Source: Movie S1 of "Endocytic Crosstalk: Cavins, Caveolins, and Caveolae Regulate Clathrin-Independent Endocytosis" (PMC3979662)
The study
The authors study how cultured mammalian cells take up material from their surface and surroundings without clathrin, and whether the proteins of caveolae (small pits in the plasma membrane) have any influence on this. They use CD44, the hyaluronan receptor at the cell surface, as a cargo to follow.

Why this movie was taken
It belongs to the tests of CD44 as a marker, before the main experiments. COS-7 cells, which lack CD44 of their own at the surface, transiently express CD44-GFP (green). They are filmed live at 37°C in culture medium containing 2 mg/ml dextran-Alexa 647 (red), a marker of fluid taken up from outside. No caveolar protein is altered here. Single merged panel, so overlap of green and red looks yellow to orange; confocal imaging. One frame about every 2.3 s; the printed clock runs from 0 to 328 s, although the caption says 7 min. Scale bar 5 µm.

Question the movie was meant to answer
Where are CD44-GFP and the dextran in the living cell over time, and how do their distributions compare?

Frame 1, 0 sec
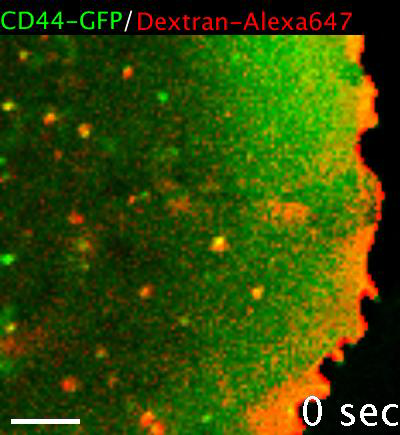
This COS-7 cell has already internalised both its surface and the surrounding fluid. CD44 is a single-pass transmembrane receptor for hyaluronan, so CD44-GFP marks the plasma membrane and any compartment derived from or travelling to it. Dextran cannot cross membranes, so it should enter only when a piece of membrane pinches off around a drop of medium. In other work, CD44 belongs to a group of clathrin-independent cargoes whose routes need not pass through sorting endosomes (PMC6058287), and clathrin-independent carriers take in much of a cell's fluid (PMC2726289). The movie tests whether the receptor and fluid share compartments.

CD44-GFP spreads diffusely over the thin lamella, as expected for a receptor free to move in the membrane. Several separate puncta, including two behind the margin, carry CD44 and dextran together, so they are probably endosomes loaded before the clock started. Others, mostly deeper in the cell, are dominated by dextran, perhaps older compartments from which CD44 has been sorted away. A few show CD44 almost alone and could be recycling or secretory carriers, or endosomes holding too little fluid to detect. The dextran along the ragged margin is probably medium around the thin edge rather than uptake; the black exterior, though bathed in dextran, appears to have been masked.

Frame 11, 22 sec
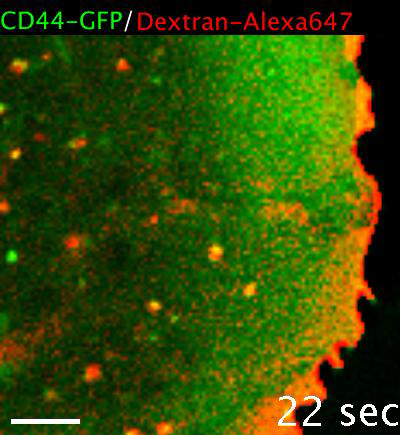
The endosomes keep CD44 and fluid together while they move. The two double-positive compartments behind the margin each drift only about 0.7 µm in 22 s and stay loaded with both, so their overlap is not a chance crossing of two separate vesicles. Another endosome deeper in the cell carries both markers about 3.5 µm further inward. That steady, directed run suggests microtubule transport, probably by dynein, while the slower ones look tethered or confined. Not all traffic is inward: a dextran-dominated compartment wanders nearly 2 µm toward the margin.

CD44 and dextran can be offset within one compartment. In the upper endosome behind the margin, CD44 keeps to one flank, roughly 0.15 µm off the dextran, however the endosome drifts. A delay between the two channel exposures would not do this, so receptor may gather in a patch of the membrane, or a small CD44 vesicle may be docked there. One CD44-only carrier persists near the cell interior while another dims, by fusing with the surface or simply leaving focus. No new carrier can be seen pinching off from the margin, so this interval shows transport of loaded endosomes rather than entry itself.

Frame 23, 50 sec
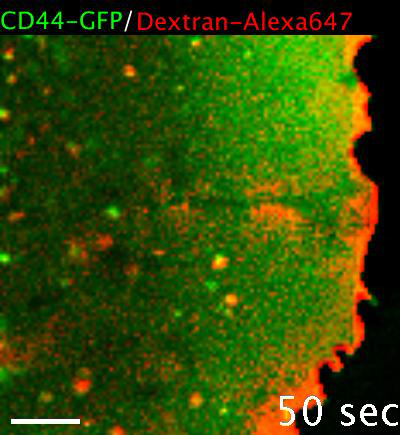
The endosomes keep their mixed cargo, and one now shows hints of sorting. Of the two double-positive endosomes behind the margin, one steps about 1.5 µm inward and then stalls, as expected if motors engage only intermittently. The other drifts one way and then back, yet its CD44 stays on the same side. An offset caused by motion between exposures should flip with direction, so this favours a real CD44-rich subdomain, though a second vesicle docked there would look similar.

At 45 s a faint CD44-rich extension trails from the endosome that stepped inward, and by 50 s a small spot lies beside it. This could be a recycling carrier budding off, but a passing vesicle is not excluded. A CD44-only carrier also appears between the two endosomes by 36 s, stays nearby and dims. It is never seen joined to either, so its origin is unknown. Another, deeper in the cell, is almost stationary from 41 s.

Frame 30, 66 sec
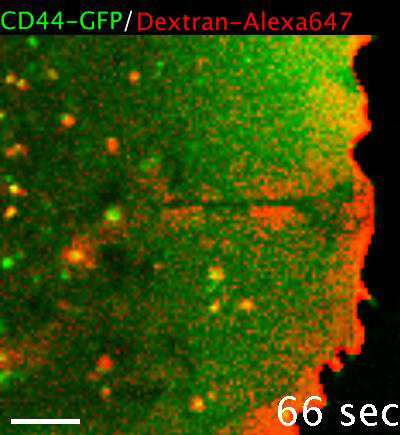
The endosomes are now gathering as well as travelling. A third compartment carrying both CD44 and dextran becomes clear deeper in the cell at 57–59 s and covers about 3 µm in the next 4–5 s to settle beside the two behind the margin. That speed and its outward course suggest a kinesin on a microtubule. The endosome that stepped inward earlier also turns back toward the margin, about 1 µm, so these loaded carriers move both ways.

The CD44-only carrier closes on the other endosome by 59 s and stays against it yet distinct: contact, perhaps tethering, but not demonstrated fusion. As it arrives, that endosome's CD44 switches within one frame to the flank facing the carrier, and it is still there at 63 s. This weakens my case for a fixed subdomain: the patch may have moved, the endosome may have rolled over, or a docked vesicle may have changed place. Beside its neighbour, the small CD44 spot follows for several frames before fading, so chance passing is less likely, but no departing bud is seen. Deeper in, a dextran-rich compartment converges on a CD44-bearing one, forming a bright double-positive cluster by clustering or fusion.

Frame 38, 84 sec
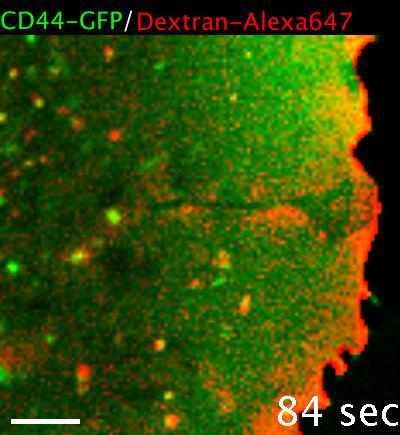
The endosomes that gathered behind the margin are dispersing again, so their meeting did not end in stable fusion. The inner of the lower pair runs about 3 µm inward by 75 s, still holding CD44 and dextran, a pace suggesting dynein, while its partner stays near the margin. Its identity is then uncertain: the double-positive compartment moving outward from 77 s could be the same one reversing or another leaving a dextran-rich neighbour deeper in. The partner elongates with both markers still filling most of it, so no sorting is evident. The CD44-only carrier stays within about 1 µm of the upper endosome, stretched by 82 s but separate, which favours tethering over passing contact.

Deeper in, the bright, almost stationary carrier that had shown mainly CD44 gains a coincident dextran spot at 72–82 s and loses most of it by 84 s, while its CD44 hardly changes. Brief contact or fusion with a fluid-filled vesicle would do this, but so would an endosome passing just above or below, and dextran haze around it rises too.

In the deeper cluster, the surrounding dextran thins while a CD44-bearing core remains, favouring temporary clustering over full fusion, though focus drift could contribute.

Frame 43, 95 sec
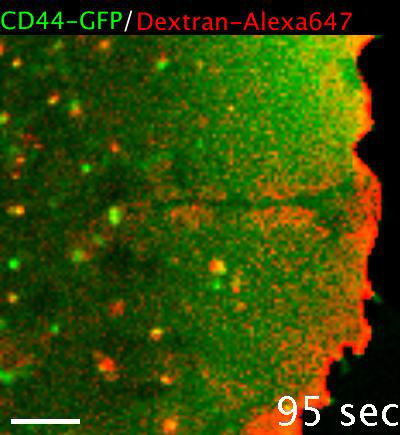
The endosomes behind the margin are meeting again, this time with a visible approach. A small dextran-rich vesicle runs almost 3 µm toward the margin between 84 and 91 s, passing the CD44-only carrier, then slows on reaching the lower endosome, probably carried by a microtubule motor and then caught by tethering. The two look joined at 91 s but are distinct at 93 s, so contact, or brief fusion, is possible but lasting merger is not. The lower endosome meanwhile moves about 1.7 µm toward its upper neighbour and dims by 95 s, most simply by leaving focus.

The upper endosome barely travels, yet from 91 s its CD44 lies mainly on the margin-facing side and dextran on the inner side. Motion between exposures explains this poorly, partly restoring the case for a receptor-rich subdomain or docked vesicle. The CD44-only carrier stays beside it, unfused. Deeper in, a dextran-rich compartment stretches at 91–93 s and then rounds up further outward, as if pulled by motors.

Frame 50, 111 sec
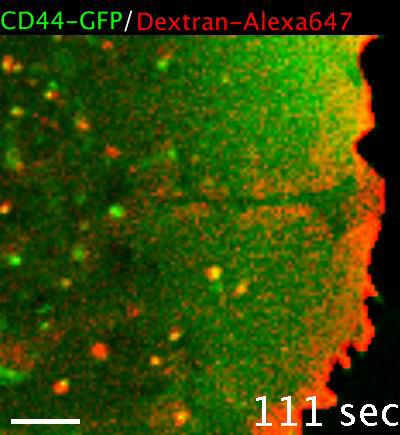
The cell is now sending loaded endosomes outward as well as inward. Deeper in, one carrying both CD44 and dextran covers about 4 µm toward the margin in 16 s, pausing near 100–104 s and keeping both markers, as intermittent kinesin pulling would give. Another darts about 2 µm outward by 100 s, returns by 104 s and moves out again, probably as opposing motors alternate.

Behind the margin, the lower endosome brightens again by 98 s, supporting my reading that it had only left focus. The CD44-only carrier shifts from the upper endosome to beside the lower one by 104–107 s, then dims, so my case for stable tethering to the upper one weakens. The upper endosome's CD44 stays on the margin-facing side until about 109 s and looks more evenly mixed with dextran only at 111 s. Deeper in, the bright, almost stationary CD44 carrier again shows some dextran at 104–107 s without losing CD44: another brief contact, or fluid at another depth.

A dextran-rich compartment stretches at 98–100 s as a second appears about 2 µm away; fission is possible, but so is arrival from another plane. From 107 s that newcomer carries CD44 on one side, perhaps a receptor subdomain or docked vesicle.

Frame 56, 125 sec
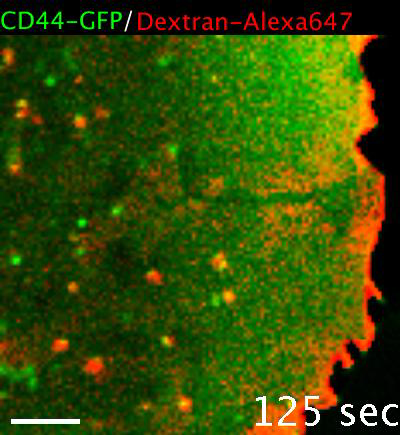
The endosomes keep converging, and here two small ones carrying both CD44 and dextran may have fused. Deeper in the cell they close from about 2.3 to about 1 µm by 114 s, and one spot remains from 116 s. That spot is not clearly larger or brighter, and a faint one shows about 2 µm away at 118 s, so one may simply have moved off or left focus.

A dextran-dominated compartment brightens as it travels almost 3 µm outward at a steady 0.2 µm/s, slow for an unimpeded motor run, so it is probably hindered. Its faint CD44 brightens too, as in an endosome coming into focus. The compartment with CD44 on one side moves about 3 µm past its dextran-rich neighbour. Its CD44 weakens at 116 and 123 s but recovers after the first dip and is partly back after the second by 125 s, so turning or a focus change fits better than loss by sorting.

Behind the margin, the lower endosome moves inward beside the CD44-only carrier, which remains unfused. Deep in the cell, CD44 lines a branching tubular structure without visible dextran. Tubules have much membrane and little volume, so this could be a recycling compartment, though Golgi-derived membrane is also possible.

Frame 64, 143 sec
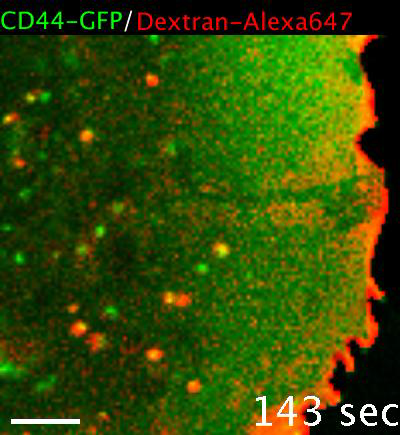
The cell is moving CD44 both ways in carriers that hold no detectable fluid. One runs about 4 µm outward by 136 s, passing the dextran-dominated compartment without merging, then reverses and runs over 5 µm inward at about 0.8 µm/s. Those speeds fit alternating kinesin and dynein, and the reversal shows that a CD44-only carrier need not be heading straight back to the surface.

A loaded endosome makes a longer run. From 127 s the lower endosome behind the margin most likely travels almost 9 µm along a curved path into the cell in about 9 s, reaching 1.4 µm/s, keeping both markers throughout: a spot with both appears further along at each frame as the last one vanishes. Dynein would explain that inward course. It ends beside another mixed endosome at 136 s. The two are separate by 141 s, when a CD44-bearing one, probably from that pair, lies against the dextran-dominated compartment; they are still distinct at 143 s, so no fusion is shown. Left behind, the CD44-only neighbour returns toward the upper endosome, unfused, which argues against a firm tether to the lower one.

The deep CD44 tubule lengthens by 134 s and lies in separate pieces by 143 s: fission is possible, but so is a middle stretch out of focus.

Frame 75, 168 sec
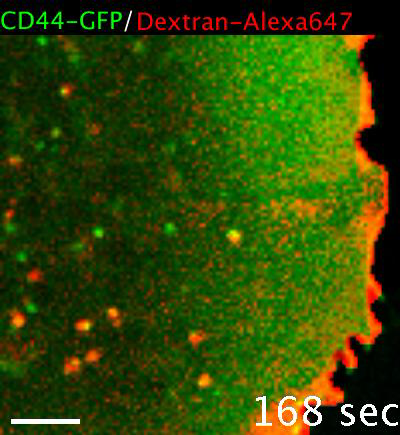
The endosomes keep touching and separating while holding their cargo, so most contacts look like brief docking rather than lasting fusion. The pair that was pressed together splits by 148 s, and the dextran-dominated partner moves nearly 3 µm over about 9 s, then slows, still carrying some CD44. Deeper in, an endosome with both markers probably runs about 5 µm inward in 5 s, a dynein-like pace, to join a dextran-rich one. They look like a single body at 152 s, but two are about 2 µm apart by 159 s. Apparent merging alone is therefore poor evidence of fusion here, including the possible fusion I noted at 114–116 s.

The CD44-only carrier behind the margin moves inward as the upper endosome edges outward, widening their gap from about 2 to nearly 5 µm. This argues against the stable tether I proposed. Another CD44-only carrier lies beside a mixed endosome at 152–155 s, then parts without detectable dextran.

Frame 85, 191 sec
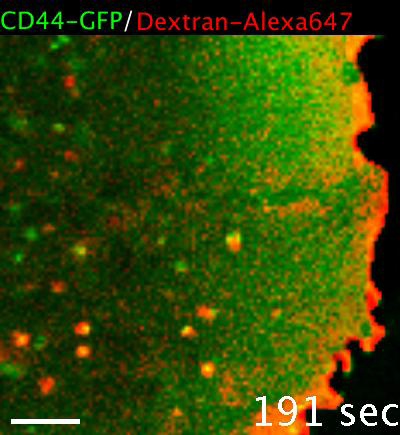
The cell shifts endosomes between neighbours while their cargo stays mixed. One carrying CD44 and dextran leaves the inner cluster and runs about 4 µm outward between 175 and 180 s, a kinesin-like pace, arriving beside a dextran-rich endosome. By 184 s that neighbour has moved off, so the meeting again looks like brief docking. Deeper in, the smaller member of another pair leaves its dextran-rich partner and settles nearer a slow-moving mixed endosome, still distinct.

A CD44-only carrier offers a better fusion candidate: it lies about 1 µm from a faint mixed compartment at 184 s, and a single spot with both markers remains at 186–191 s. Earlier apparent mergers came apart, so overlap remains possible.

The upper endosome behind the margin barely moves, and through the whole interval its CD44 keeps to one flank, with dextran toward the other, plainest at 191 s. More than 20 s on one side means the arrangement is not a passing flicker and again fits a receptor subdomain or docked vesicle. The CD44 side differs from that at 91–95 s, so the arrangement lasts but is not fixed.

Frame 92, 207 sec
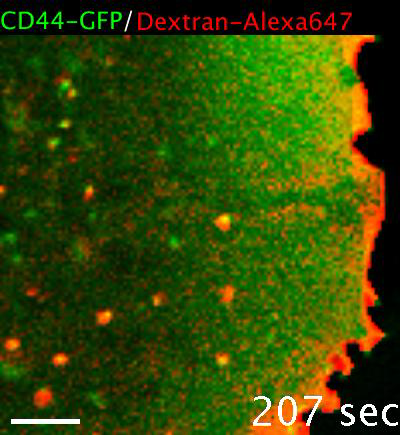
The endosomes keep their shared cargo as neighbours separate. Deeper in, the close pair parts from about 1.6 to over 4 µm, and both members still hold CD44 and dextran, as expected for separate carriers pulled by their own motors. Nearer the margin, a small mixed endosome passes close to a dextran-rich one at 193 s and moves outward. By 200 s it is about 2 µm from the CD44-only carrier, then it runs roughly 3.5 µm inward in 7 s without visibly merging with either, a reversal that fits kinesin giving way to dynein.

My fusion candidate at 186–191 s now looks weak: that spot is mainly CD44 at 193–196 s, and by 207 s faint CD44 and dextran lie side by side.

The upper endosome stretches toward the margin at 202 s, then rounds up about 1.6 µm from its 191 s position. Its CD44 still favours the same flank afterwards, only swung a little toward the margin, so the segregation outlasts the stretch and the patch turns slowly rather than dispersing. In another deep cluster, CD44-bearing spots gather beside dextran by 200 s but remain distinguishable, again favouring docking.

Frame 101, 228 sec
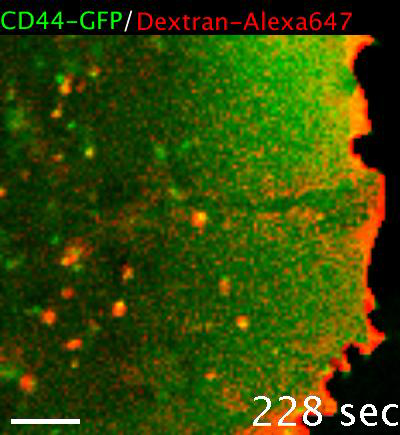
The endosomes keep making brief contacts, and one now shows an encounter and its end clearly. Deeper in the cell, a small endosome with CD44 and dextran closes from about 4 µm on a larger mixed one, which bears a short projection at 214–218 s. By 221 s a small mixed spot lies about 2 µm away, and the larger one remains. Docking and release fit best, but brief fusion followed by fission would look the same.

A CD44-only carrier sits about 1 µm from a dextran-rich endosome at 218–223 s. By 228 s the carrier is no longer there and the endosome shows no obvious CD44 gain, so proximity has not visibly delivered receptor.

Behind the margin, the upper endosome moves nearly 2 µm inward, approaching its CD44-only neighbour to about 2 µm before that carrier dims or leaves. Another mixed endosome, not the lower one I followed earlier, which had run inward, probably moves nearly 3 µm along the margin by 214 s, then slows, still carrying both markers, consistent with intermittent motor pulling.

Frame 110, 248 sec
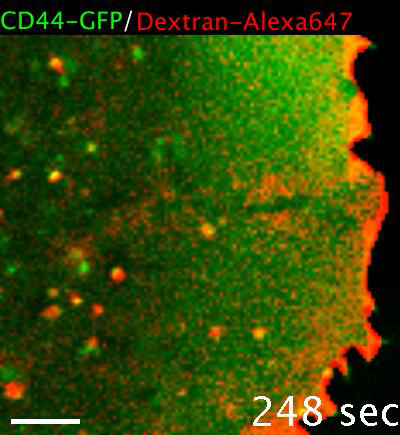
The cell's CD44-only carriers keep meeting fluid-filled endosomes without mixing cargo, so contact still does not show fusion. Deeper in the cell, one overlaps a dextran-bearing endosome at 234 s, then parts by 241 s and stays bright without detectable dextran. Nearby, a stretched CD44 carrier lies beneath a dextran-rich endosome at 234 s, separates by about 1.5 µm, changes sides by 241 s, and is back against it by 246–248 s. Such independent movement favours a separate tubular carrier, perhaps on nearby microtubules, over a fixed receptor subdomain, although a thin, unseen membrane link is possible.

Two mixed endosomes draw together at 232 s and look like one elongated body at 234–237 s. A smaller compartment lies beside it by 241 s and the main one later rounds up, so docking and release, or brief fusion then fission, both fit.

Behind the margin, the upper endosome drifts about 1 µm and dims, while two others also shift slowly, all keeping both markers. The receptor and fluid therefore still largely travel together.

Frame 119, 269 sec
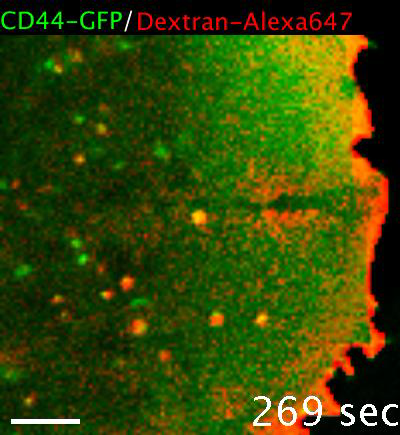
The cell moves several endosomes outward without unloading them, and speed varies along the way. Deeper in, the larger mixed endosome probably covers nearly 5 µm toward the margin by 259 s, then slows to under 2 µm over the next 10 s, as intermittent kinesin pulling or tethering would give. A smaller dextran-rich vesicle travels just ahead before separating to almost 3 µm. It may be the one that left the stretched CD44 carrier by 250 s, which would support that carrier being independent rather than a receptor subdomain.

A dextran-dominated endosome with some CD44 goes about 3 µm outward, then reverses from 262 s, consistent with dynein taking over. Two small compartments meet at 259 s and are apart again by 264 s.

The bright CD44-only carrier stays put while its mixed neighbour fades; a second CD44 spot beside it at 269 s has no visible origin. The upper endosome brightens again, still double-positive, so its earlier dimming was probably focus rather than cargo loss.

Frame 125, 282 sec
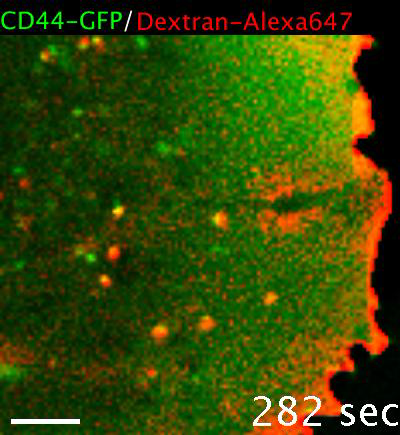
The cell sends a CD44-only carrier outward in one clear run, without detectable fluid. From between two endosome groups, this short, stretched carrier travels almost 6 µm in about 6 s toward the upper endosome, at a steady kinesin-like pace of near 1 µm/s. It then slows within 2 µm of that endosome and fades from 278 s. A recycling tubule fusing with the surface would fade like this, but so would one leaving focus, and no burst of membrane signal marks fusion.

Mixed endosomes behave as before. Two deeper ones press together at 271–273 s, then part to about 2 µm, each keeping both markers: docking again. A third probably runs nearly 5 µm by 275 s, then slows sharply. The upper endosome drifts 1.6 µm outward, with CD44 now toward the cell interior and dextran toward the margin. The two CD44 spots draw together by 273–275 s and separate by 278 s, which argues against lasting fusion.

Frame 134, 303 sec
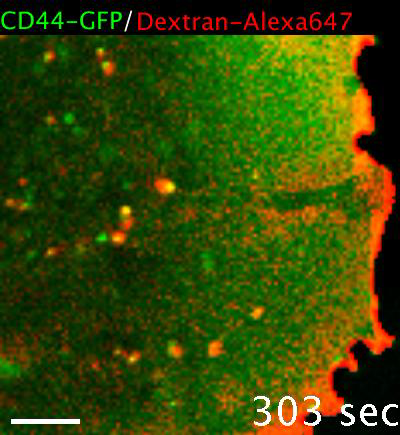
The upper endosome behind the margin, nearly stationary for much of the movie, is now hauled into the cell with its cargo intact. It jumps about 2 µm between 287 and 289 s, stalls until 296 s, then covers roughly 3 µm more by 303 s, as intermittent dynein pulling would give. It ends as a doublet, dextran-rich on the inner side and with more CD44 on the outer: stretching, sorting or a newly docked neighbour could each explain this.

Deeper in, a small mixed endosome probably meets its dextran-rich neighbour, which looks larger at 291 s; two bodies are present again by 300 s, once more favouring docking and release. The bright CD44-only carrier comes within about 1 µm without gaining visible dextran. The three mixed endosomes nearer the margin drift only 1.4–2 µm, still double-positive.

A faint CD44-only carrier persists near where the earlier outward runner faded, so fusion with the surface now looks less likely there than a change of focus.

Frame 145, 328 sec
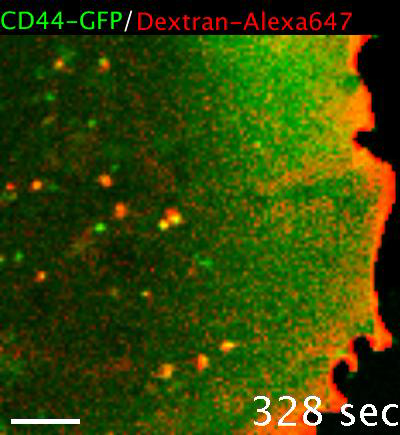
The cell keeps passing endosomes between neighbours with their cargo still mixed. A small CD44-rich endosome that also holds dextran sits beside a dextran-rich pair until 319 s. It then moves about 3 µm outward in 9 s to press against the endosome hauled inward earlier, where the two are still distinct. That endosome's doublet had become a more compact mixed body by 314 s, which weakens the case that it was sorting.

The dextran-rich pair looks like one body for part of 307–323 s, yet two bodies lie about 2.4 µm apart by 328 s, favouring prolonged docking. The bright CD44-only carrier stays nearby without gaining dextran. Nearer the margin, a faint one brightens and stretches from 319 s, as a tubule entering focus would.

Three mixed endosomes shift 1.4–3.2 µm in a shared direction, perhaps carried partly by cytoplasmic flow.

Overall, most visible fluid-filled endosomes carry CD44, alongside a CD44-only minority. Entry itself and its clathrin dependence remain unseen.

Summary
This COS-7 cell carries its surface receptor and drunk fluid in shared, motile endosomes. Dextran cannot cross membranes, so endosomes holding it were probably loaded by earlier uptake. At 0 s, CD44-GFP already spreads across the lamella and lies with dextran in many endosomes; some are dextran-dominated, and a few carriers show CD44 alone.

Loaded endosomes drift, stall and run at up to about 1.4 µm/s in both directions, as alternating kinesin and dynein would produce. One comes outward at 59–64 s, another at 95–111 s; the lower endosome most likely runs almost 9 µm into the cell at 127–136 s, and the upper endosome is hauled inward at 287–303 s after moving little for much of the movie. They repeatedly meet and part (148–159, 214–221, 271–278 s), so most contacts look like docking, though brief fusion cannot be excluded. CD44-only carriers also run both ways, at 127–143 s and 269–278 s. Mixed cargo persists to 328 s. No carrier is seen pinching off from the plasma membrane.

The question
The movie answers it partly. CD44 lies diffusely at the surface and in most visible fluid-filled endosomes, while dextran is in those endosomes and the surrounding medium. Roughly nine in ten of the brightest dextran puncta carry detectable CD44, against fewer than one in ten random positions; the share is lower among faint puncta, partly because weak signals are missed. The overlap is real co-transport rather than chance crossing, because individual endosomes keep both markers while moving (0–22, 95–111, 287–303 s). The distributions are not identical: some endosomes are dextran-dominated (168, 248 s), and about a fifth of bright CD44 puncta show no dextran (168, 228–248, 328 s). This is one cell and one plane, with the same endosomes counted repeatedly. The frames do not show entry, carrier age or clathrin independence, so they support CD44 as a marker of fluid-containing compartments but not its route in.

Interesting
1. CD44-only carriers move both outward and inward (127–143, 269–278 s). They could be recycling tubules, secretory carriers, or endosomes with too little fluid to detect. In other work, CD44 belongs to cargoes that need not pass through sorting endosomes (PMC6058287), which would suit a direct recycling route. I am confident of the movement, not of the identity. Surface-labelled anti-CD44 would separate endocytosed from new receptor; Rab11 or Rab8 co-imaging and TIRF would test recycling and surface fusion.

2. Endosomes touch and separate without lasting merger (152–159, 307–328 s), and one almost stationary CD44 carrier shows dextran only at 72–82 s and more weakly at 104–107 s while its CD44 stays steady. Tethering may outlast or replace fusion, fusion may be brief, or a second endosome may pass at another depth. I am moderately confident of docking, since focus changes hide some identities, and unsure about the carrier. Two dextran colours loaded separately, filmed in fast 3D, would reveal content mixing; perturbing EEA1 or Rab5 would test tethering.

3. CD44 and dextran often occupy different sides of an endosome. In the upper endosome CD44 keeps one flank for tens of seconds (0–57, 168–207 s) and then changes side, once within a single frame as a CD44-only carrier arrives (59 s). The offset does not grow with speed or follow direction, so motion between the two exposures is not the cause. A receptor-rich patch of membrane that turns with the endosome, or a docked vesicle, would fit; I am confident of the offset and unsure of the cause. Super-resolution with a sorting-nexin marker, or correlative electron microscopy, would distinguish them.

